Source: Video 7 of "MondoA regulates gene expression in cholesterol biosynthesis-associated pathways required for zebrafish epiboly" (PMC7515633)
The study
The authors examine what the glucose-sensing transcription factor MondoA does in early zebrafish development. They block its production with a morpholino (an antisense oligonucleotide) and follow epiboly, the spreading of the cell cap (blastoderm) over the yolk. Three layers take part: the outer enveloping layer (EVL), the deep cells, and the yolk syncytial layer (YSL), which belongs to the yolk cell and contains nuclei.

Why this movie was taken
To follow the nuclei of the different layers in live embryos. Tg(h2afva:h2afva-GFP) embryos carry a GFP-tagged histone that labels all nuclei (green); the grey image is probably brightfield. Left, labelled mondo-mis: embryo injected at the one-cell stage with a 5-base mismatch control morpholino. Right, labelled mondo-mo: embryo injected with the mondoa morpholino; this image is rotated within its panel. Confocal stacks, 2 µm steps, about 180 µm deep, every 13 min at 28°C; the printed clock runs from 7.00 to 14.70 hpf (hours post fertilization). White circles at 10.08 hpf mark EVL nuclei in the right embryo, identified from a reflection channel not shown. No scale bar is stated.

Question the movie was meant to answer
How do the nuclei of the different layers, particularly the EVL, move relative to the blastoderm margin in each embryo?

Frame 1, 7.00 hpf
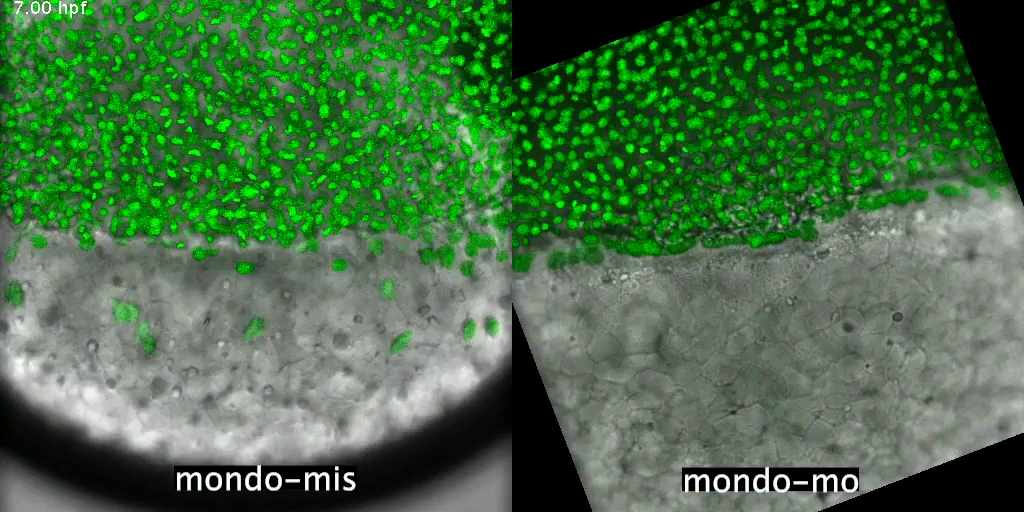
Epiboly here is the joint spreading of three layers over one huge yolk cell. In zebrafish generally, the EVL, a thin epithelial sheet, is sealed at its rim to the YSL. Actomyosin in the YSL tows that rim toward the vegetal pole, while yolk microtubules help carry YSL nuclei and deep cells thin and spread by intercalating. Blocking MondoA tests whether this coupled advance needs it. Because histone-GFP labels every nucleus, layers must be told apart by nuclear size, position and movement.

At 7.00 hpf, normally mid-gastrulation, the control blastoderm ends in a dense front of small nuclei, mostly deep cells. Beyond it, larger, paler nuclei lie scattered over otherwise bare yolk, some well toward the vegetal side; these are probably external YSL nuclei already ahead of the deep-cell margin. In the morphant, large, often elongated nuclei, probably also YSL, are instead crowded in a band along the margin, with none visible on the yolk beyond. Their distribution therefore already differs, although a single frame cannot say whether they failed to advance or the embryo is simply delayed. The morphant's vegetal pole is out of view, so epiboly progress cannot be compared directly, and EVL nuclei cannot yet be picked out with confidence in either embryo.

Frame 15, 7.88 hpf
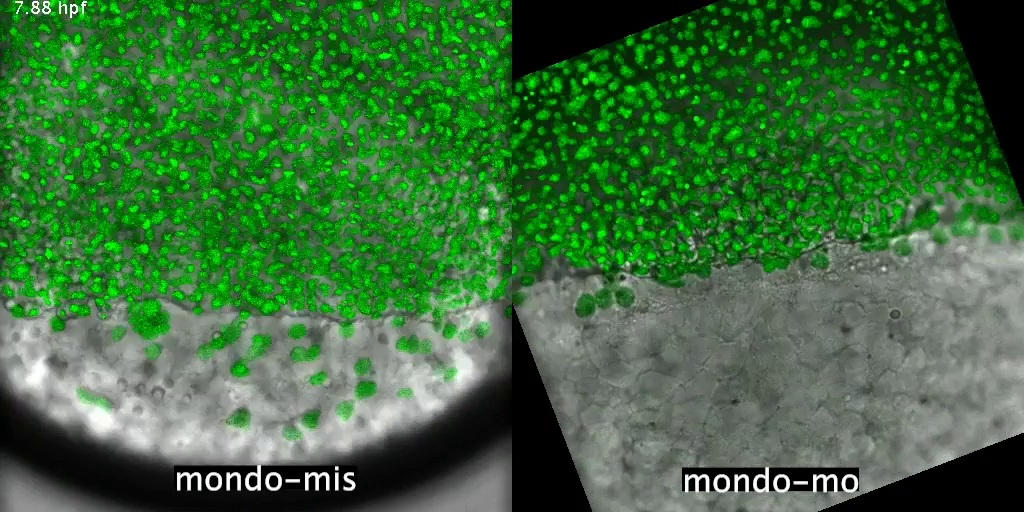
The control blastoderm keeps spreading steadily vegetalward, with its probable external YSL nuclei still leading. The deep-cell front covers about a third of the yolk visible below it at 7.00 hpf, and the leading YSL nuclei move ahead of it at least as fast. More YSL nuclei now lie beyond the front, apparently emerging from the margin. YSL nuclei become postmitotic before epiboly begins (PMC12912265), so redistribution is likelier than proliferation. Yolk microtubules and the advancing YSL probably carry them. From 7.44 hpf one large, lobed mass, about three times the area of a single YSL nucleus, sits at the front and travels with it. It is probably a cluster of YSL nuclei, so these nuclei can clump during normal epiboly.

The morphant margin also advances, but beside almost stationary yolk granules it covers only about a third of the control's distance, if both panels share a scale. Its large marginal nuclei turn from elongated to rounder, and a small group on one flank now sits just beyond the front, yet most remain at the margin. Epiboly is therefore slowed rather than blocked here. Small nuclei become denser near this margin, perhaps because deep cells arrive faster than the edge advances, or involute beneath it. EVL nuclei remain indistinguishable, so whether the EVL itself lags is unresolved.

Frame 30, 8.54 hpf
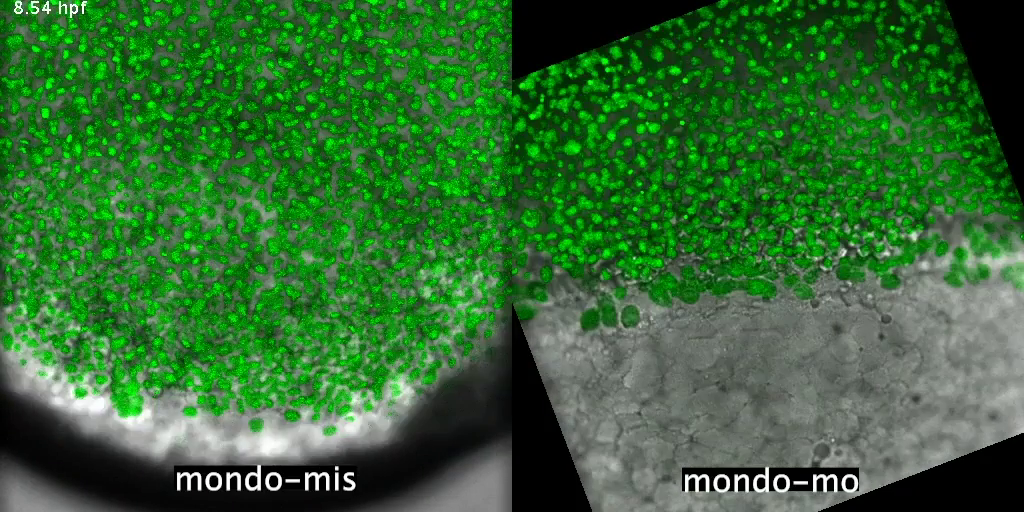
The control embryo is closing its blastoderm over the last of the visible yolk, and the deep-cell front is now catching up with the YSL nuclei. The front advances steadily, while the strip of yolk carrying large nuclei shrinks until only a few remain just ahead. At first those nuclei kept pace; later the leading ones hardly advance in projection. The blastoderm is probably overriding them as the external YSL narrows under actomyosin tension, although foreshortening near the vegetal limb, or nuclei passing beyond it, would look similar. The large probable YSL cluster moves with the front and projects from it as a short, lobed finger by 8.54 hpf.

The morphant's deep-cell front covers roughly an eighth of that distance. Its large marginal nuclei form a more distinct band as they shift vegetalward, clearly further than the small deep-cell nuclei behind, and the flank group also moves on. The YSL nuclei can therefore still move, but slowly and without scattering, so weak YSL advance and poor deep-cell spreading probably coexist. The still-dense deep-cell front fits that reading. The EVL edge cannot be separated here.

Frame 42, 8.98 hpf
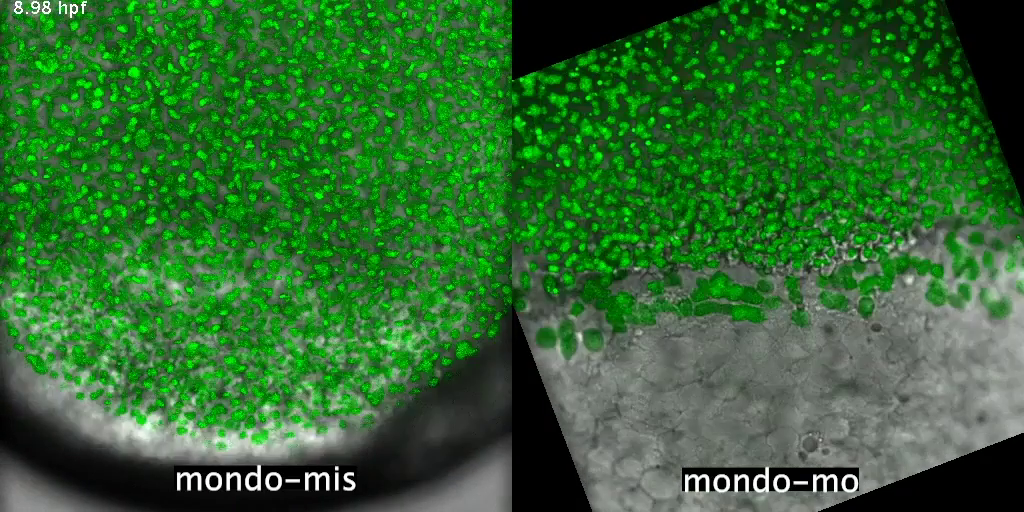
The morphant's yolk-cell layer is now pulling away from its deep cells. The large, probable YSL nuclei advance together as a loose band, and a strip free of deep cells opens behind much of it while the dense front of small deep-cell nuclei barely moves. Because the gap widens progressively, the deep cells now look like the more strongly stalled layer. YSL nuclei are therefore not simply held at the margin, though they still lag far behind the control. Some gather into clumps or lie stretched parallel to the margin, perhaps reflecting uneven transport on yolk microtubules or circumferential tension in the YSL. The EVL rim may be travelling with the YSL ahead of the deep cells, but its nuclei are not separately identifiable.

In the control, small nuclei have filled in around the last large ones near the visible vegetal edge, supporting deep-cell catch-up. The front advances only slightly further in projection, so curvature probably hides continuing closure.

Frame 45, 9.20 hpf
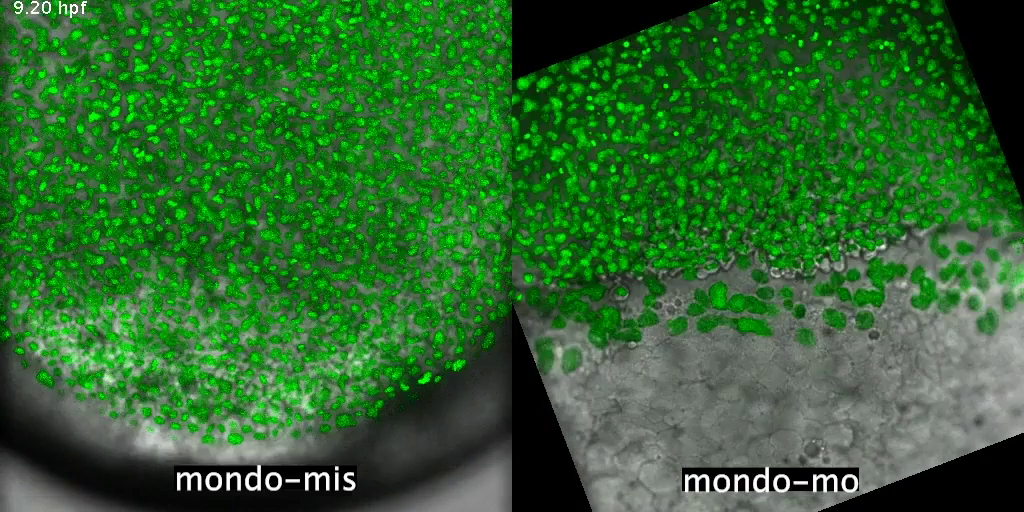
The morphant's YSL nuclei continue to move ahead of the deep cells. Against nearly stationary yolk granules, most of the large nuclei shift a short way vegetalward while the dense deep-cell front advances little, so the gap between them widens slightly. The central clumps also loosen into separate, mostly oval nuclei. Their crowding is therefore partly reversible, which argues against permanent aggregation and fits nuclei being redistributed within one shared cytoplasm, probably by yolk microtubules and YSL flow. The weak point still looks like deep-cell spreading, with YSL advance slow rather than absent. The deep cells might lack intercalation or suitable contact with the EVL and YSL, but nuclei alone cannot tell which.

In the control, the deep-cell nuclei rearrange but the visible vegetal edge hardly advances, with a few larger nuclei still at its rim. This is probably the limit of the view rather than a stall in closure. EVL nuclei remain unidentifiable in both embryos.

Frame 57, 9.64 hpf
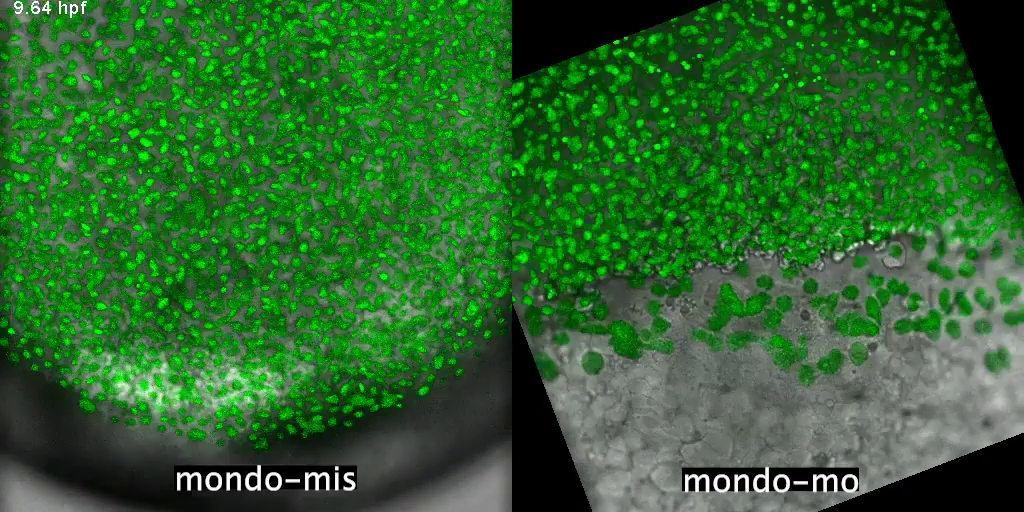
The morphant's layers uncouple further: the deep-cell front holds its position while the yolk-cell layer keeps creeping vegetalward. The leading large, probable YSL nuclei advance over the yolk, whereas the refractile, lumpy rim of deep cells does not advance and even draws back slightly near the centre. The nuclear band therefore broadens rather than simply translating. Several central nuclei touch again in irregular clumps, so the loosening noted earlier was not a lasting recovery; nuclei in this shared cytoplasm probably meet and separate as uneven flow or microtubule transport carries them.

Smaller, round, more evenly spaced nuclei now occupy the gap beside the deep cells. They could be EVL nuclei stretched over the yolk, which would mean that the EVL has outrun the deep cells, or YSL nuclei lagging behind the rest. Nuclear shape alone cannot decide.

The control is visibly finishing closure, although its nuclear edge advances little in projection. The pale strip of uncovered yolk along the vegetal limb darkens, one flank first, and is almost gone by 9.64 hpf, probably as the blastoderm's thick edge wraps over it. A small tilt could contribute, but would not readily explain this progressive loss of bare yolk.

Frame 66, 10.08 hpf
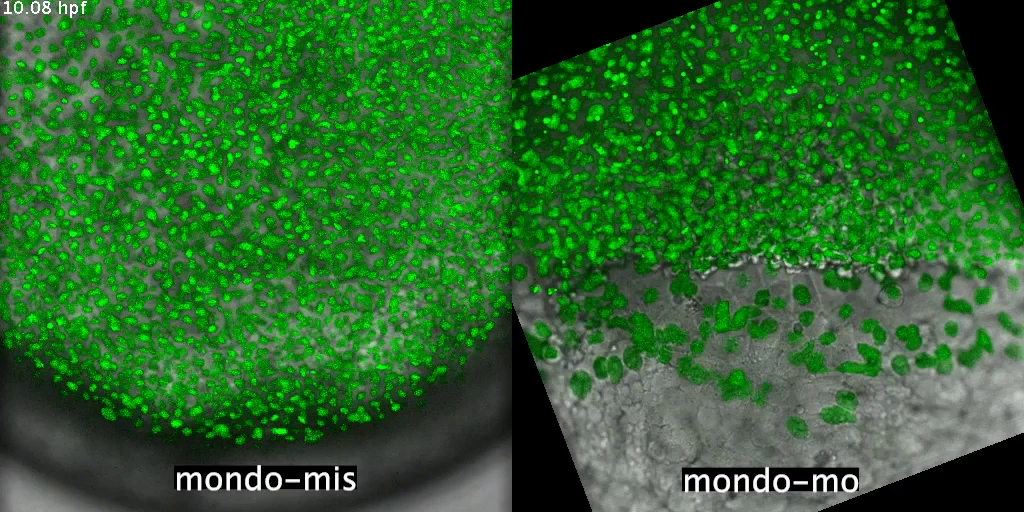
The morphant's yolk-cell layer stretches further from its deep cells, and now does so unevenly. Its central leading nuclei, probably YSL, travel roughly twice as far as those on one flank, so a few become isolated over otherwise bare yolk. Neighbours in one syncytium are thus moving at different rates, which suggests local flow or microtubule transport rather than a rim towed evenly by actomyosin. If both panels share a scale, these leaders now move about as fast as the control's YSL nuclei did before 7.88 hpf, so YSL transport here may be late rather than incapable of normal speed. Clumps partly open again while others persist.

The deep cells, nearly stationary before, start to move again: the part of their refractile margin that lagged advances and the front straightens, but more slowly than the leading YSL nuclei.

Smaller round nuclei remain in the gap, where faint fine lines appear that could be borders of stretched EVL cells. The marking circles cannot be made out here, so EVL identity stays unconfirmed.

The control's last pale strip at the vegetal limb is gone, consistent with closure being nearly finished, although the pole is hidden. Toward the animal side on one flank, its nuclei begin to thin out, perhaps as deep cells start converging elsewhere.

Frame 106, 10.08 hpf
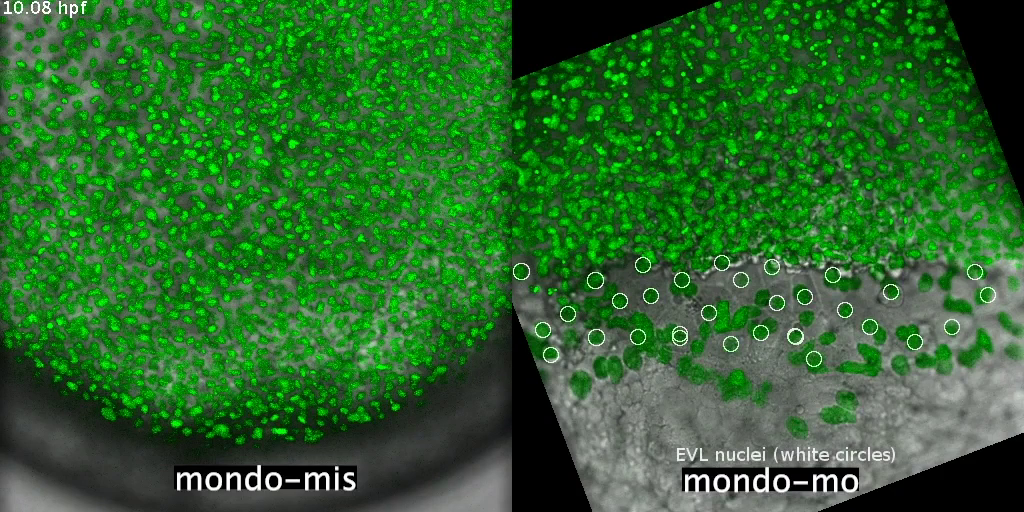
No developmental time passes here: the clock and every nucleus stay fixed while the authors' circles appear, so what changes is the identity of the layers. In the morphant, the EVL has outrun the deep cells. Its marked nuclei, mostly small, round and fairly evenly spaced, extend from the deep-cell margin across much of the gap. That spacing fits an epithelium with separate cells, whereas the larger unmarked nuclei that clump among and beyond them are probably YSL nuclei sharing one cytoplasm. The strip free of deep cells behind the leading YSL nuclei is therefore largely covered by EVL.

Some YSL nuclei probably lie beneath the EVL, while others are well ahead of it, consistent with the EVL staying attached to the YSL, although its rim is not visible. A deep-cell lag behind the EVL is also known from embryos with impaired E-cadherin or cofilin 1 (PMC3008747). Here the EVL is advanced relative to the deep cells, yet still far behind the control's coverage. The control's EVL is unmarked.

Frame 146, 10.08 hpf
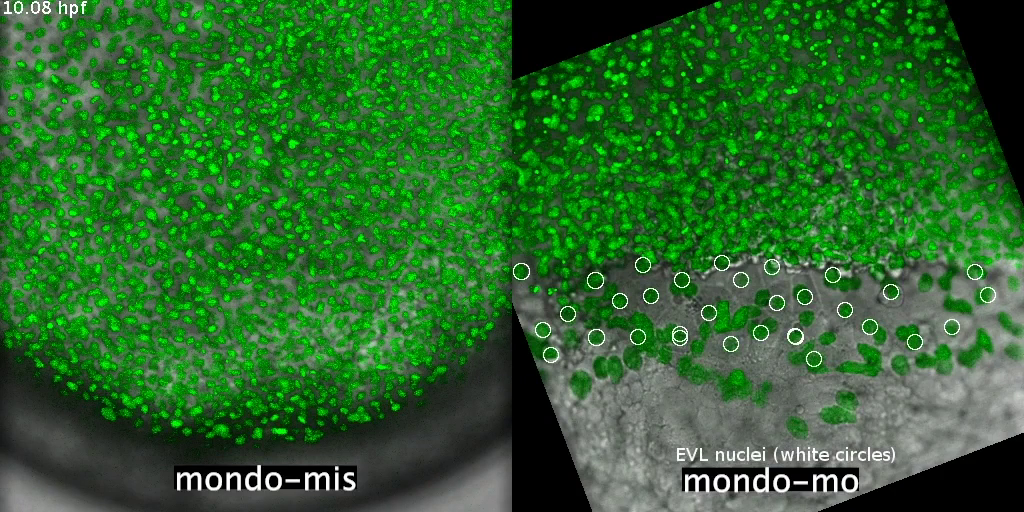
Neither embryo advances here, because the movie is held at 10.08 hpf with every nucleus and the deep-cell margin fixed. The pause says nothing about epiboly rate or a stall.

The held image does strengthen the layer reading in the morphant. Faint, fairly straight lines run vegetalward from the deep-cell margin between marked nuclei, where borders of thin, stretched EVL cells would be expected, so the EVL probably forms a continuous sheet over this gap. Unmarked nuclei, probably YSL, sit among the marked ones, as expected if the EVL overlies the YSL with no deep cells between them. One refinement to the earlier note: several of these unmarked nuclei are about as small and oval as the marked ones, so size and spacing alone do not separate the layers, and the EVL identity rests on the authors' reflection channel. Whether the EVL keeps pace with the YSL needs later time points.

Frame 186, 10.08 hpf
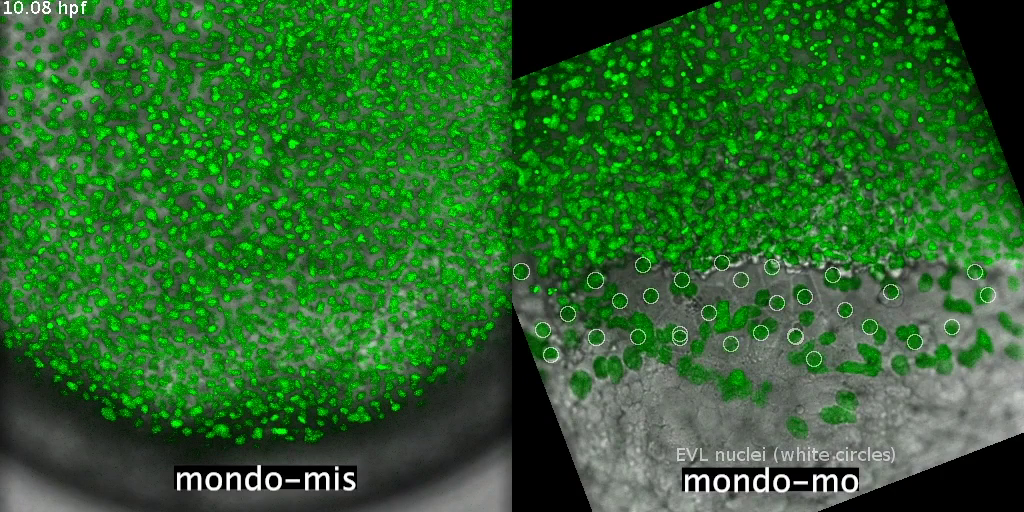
Neither embryo moves: the clock stays at 10.08 hpf and every nucleus holds its place while the circles begin to fade, so this is still the pause and says nothing about the rate of epiboly.

The held morphant does show how its layers are ordered. The most vegetal marked EVL nuclei lie a little over halfway from the deep-cell margin to the farthest probable YSL nuclei. Because each EVL nucleus sits inside a broad, flat cell, the EVL rim must lie somewhat beyond them, but it probably does not reach the most isolated YSL nuclei. That order, deep cells behind EVL and EVL behind the leading YSL nuclei, is compatible with an EVL still attached to the YSL, since external YSL nuclei can travel ahead of the attachment. Only movement after the pause can show whether the EVL keeps advancing.

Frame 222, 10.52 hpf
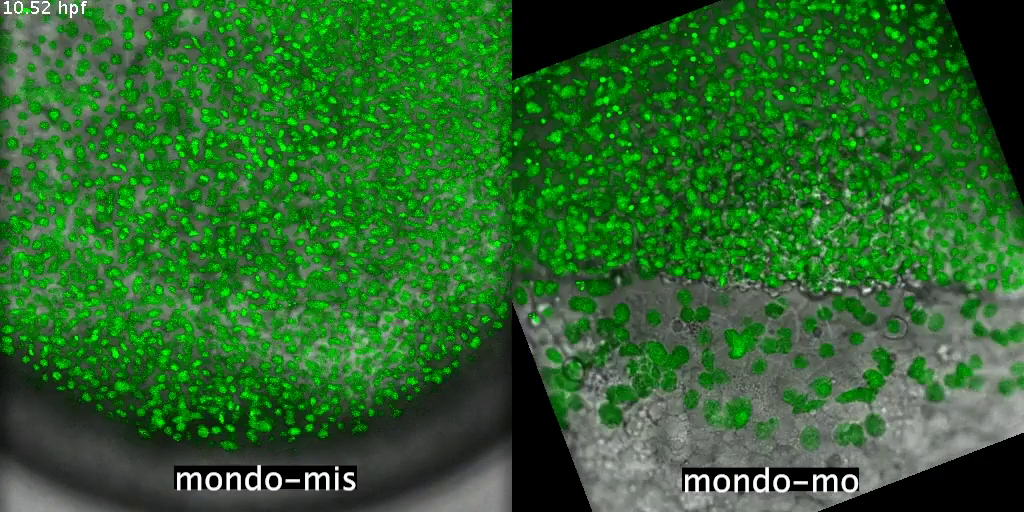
The morphant's deep cells are keeping closer pace with the layers ahead of them. Their margin moves vegetalward by about as much as the leading, probable YSL nuclei, so the gap persists without clearly widening near the centre. The EVL is still advancing: one marked nucleus, recognisable because it lies in a distinctive rounded profile, can be followed after the marks fade, and it moves rather further than the deep-cell margin beside it. The other small nuclei in the gap shift by a similar amount. Yolk granules show no matching vegetalward drift, so this is movement of the layers over the yolk rather than of the whole embryo. Many probable YSL nuclei become rounder and more scattered while some clumps persist, suggesting continued uneven redistribution. Deep cells just behind the margin look more refractile and lumpy over a broader area, perhaps from piling up or weaker cohesion.

In the control, nuclei rearrange while the visible vegetal edge barely moves. The animal-side region that had begun to thin becomes sparser, leaving evenly spaced nuclei there. Deep cells are probably leaving it by convergence toward the embryonic axis, as is usual around this stage, but axis orientation is not given.

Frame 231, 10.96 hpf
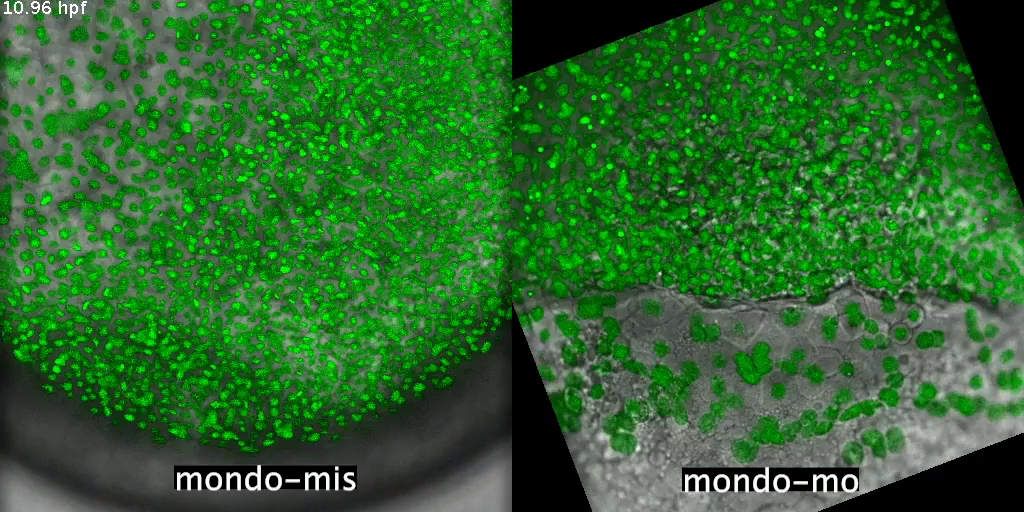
The morphant's deep-cell edge changes from a lumpy rim to a smoother, scalloped contour, mostly after 10.74 hpf, while the refractile cells behind it look more dispersed. Smooth arcs between peaks suggest that the margin is under tension, perhaps through cells rounding less and cohering better, but a local fold in the overlying EVL could look similar. Large, flat, polygonal outlines are now clearer in the gap, strengthening the case for a continuous EVL there. The margin and leading probable YSL nuclei move vegetalward by similar small amounts, so their separation near the centre hardly changes. The EVL is slowing too: the rounded cell with a marked nucleus edges forward to 10.74 hpf and then stops, and most other gap nuclei advance little after that time. Many also shift sideways before 10.74 hpf, so slight rolling may contribute.

In the control, the sparse animal-side region expands as small nuclei crowd toward the opposite flank, supporting deep-cell convergence. Thinning there exposes evenly spaced nuclei, probably EVL, and large, clumped ones, probably YSL. With the cluster carried at its margin earlier, this again suggests that YSL clumping is not specific to MondoA loss. The visible vegetal edge stays put.

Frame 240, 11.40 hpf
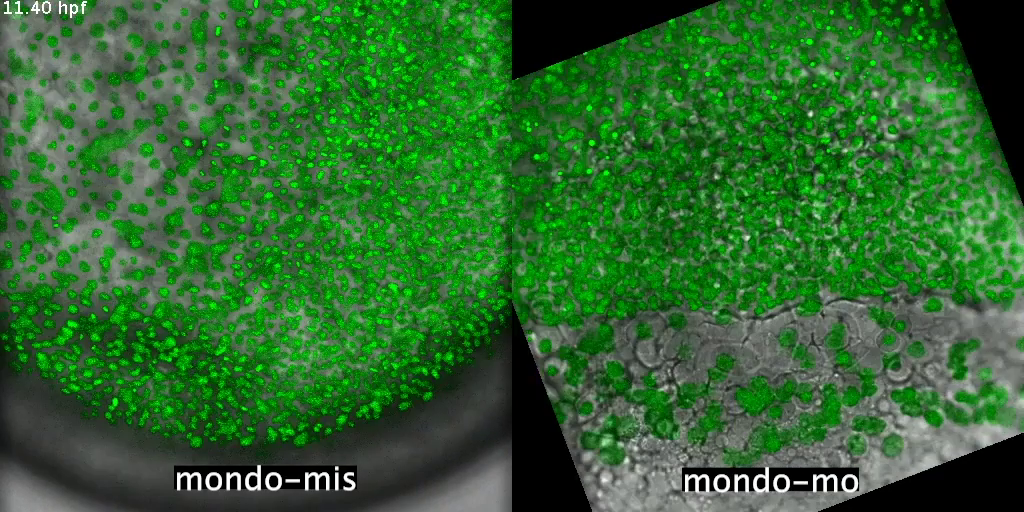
The morphant's layers stop separating: the YSL gains little while the deep cells close part of the gap. The deep-cell margin creeps vegetalward, mainly after 11.18 hpf, and its sharp peak flattens, but the farthest probable YSL nuclei in view make almost no net advance. Near the centre the field of view ends just beyond them, so a few could have passed out of sight. Nuclei behind them, including a central clump, move up and crowd into the leading band, so YSL transport continues locally without clearly extending the front.

After 11.18 hpf, many rounded, sharply outlined profiles replace the flat polygonal outlines in the gap. A few enclose nuclei, so some EVL cells may be rounding as the stretched sheet loses tension or integrity; one rounded cell, whose nucleus was among those marked, has been present since about 9.64 hpf, so rounding alone need not mean imminent failure. Most profiles show no nucleus and could be yolk globules or surface blebs, or a change in focus. This could be early failure of the yolk-cell surface, but no rupture is visible.

In the control, the sparse animal-side region grows as small nuclei crowd toward the opposite flank, further supporting convergence, while the visible vegetal edge stays put.

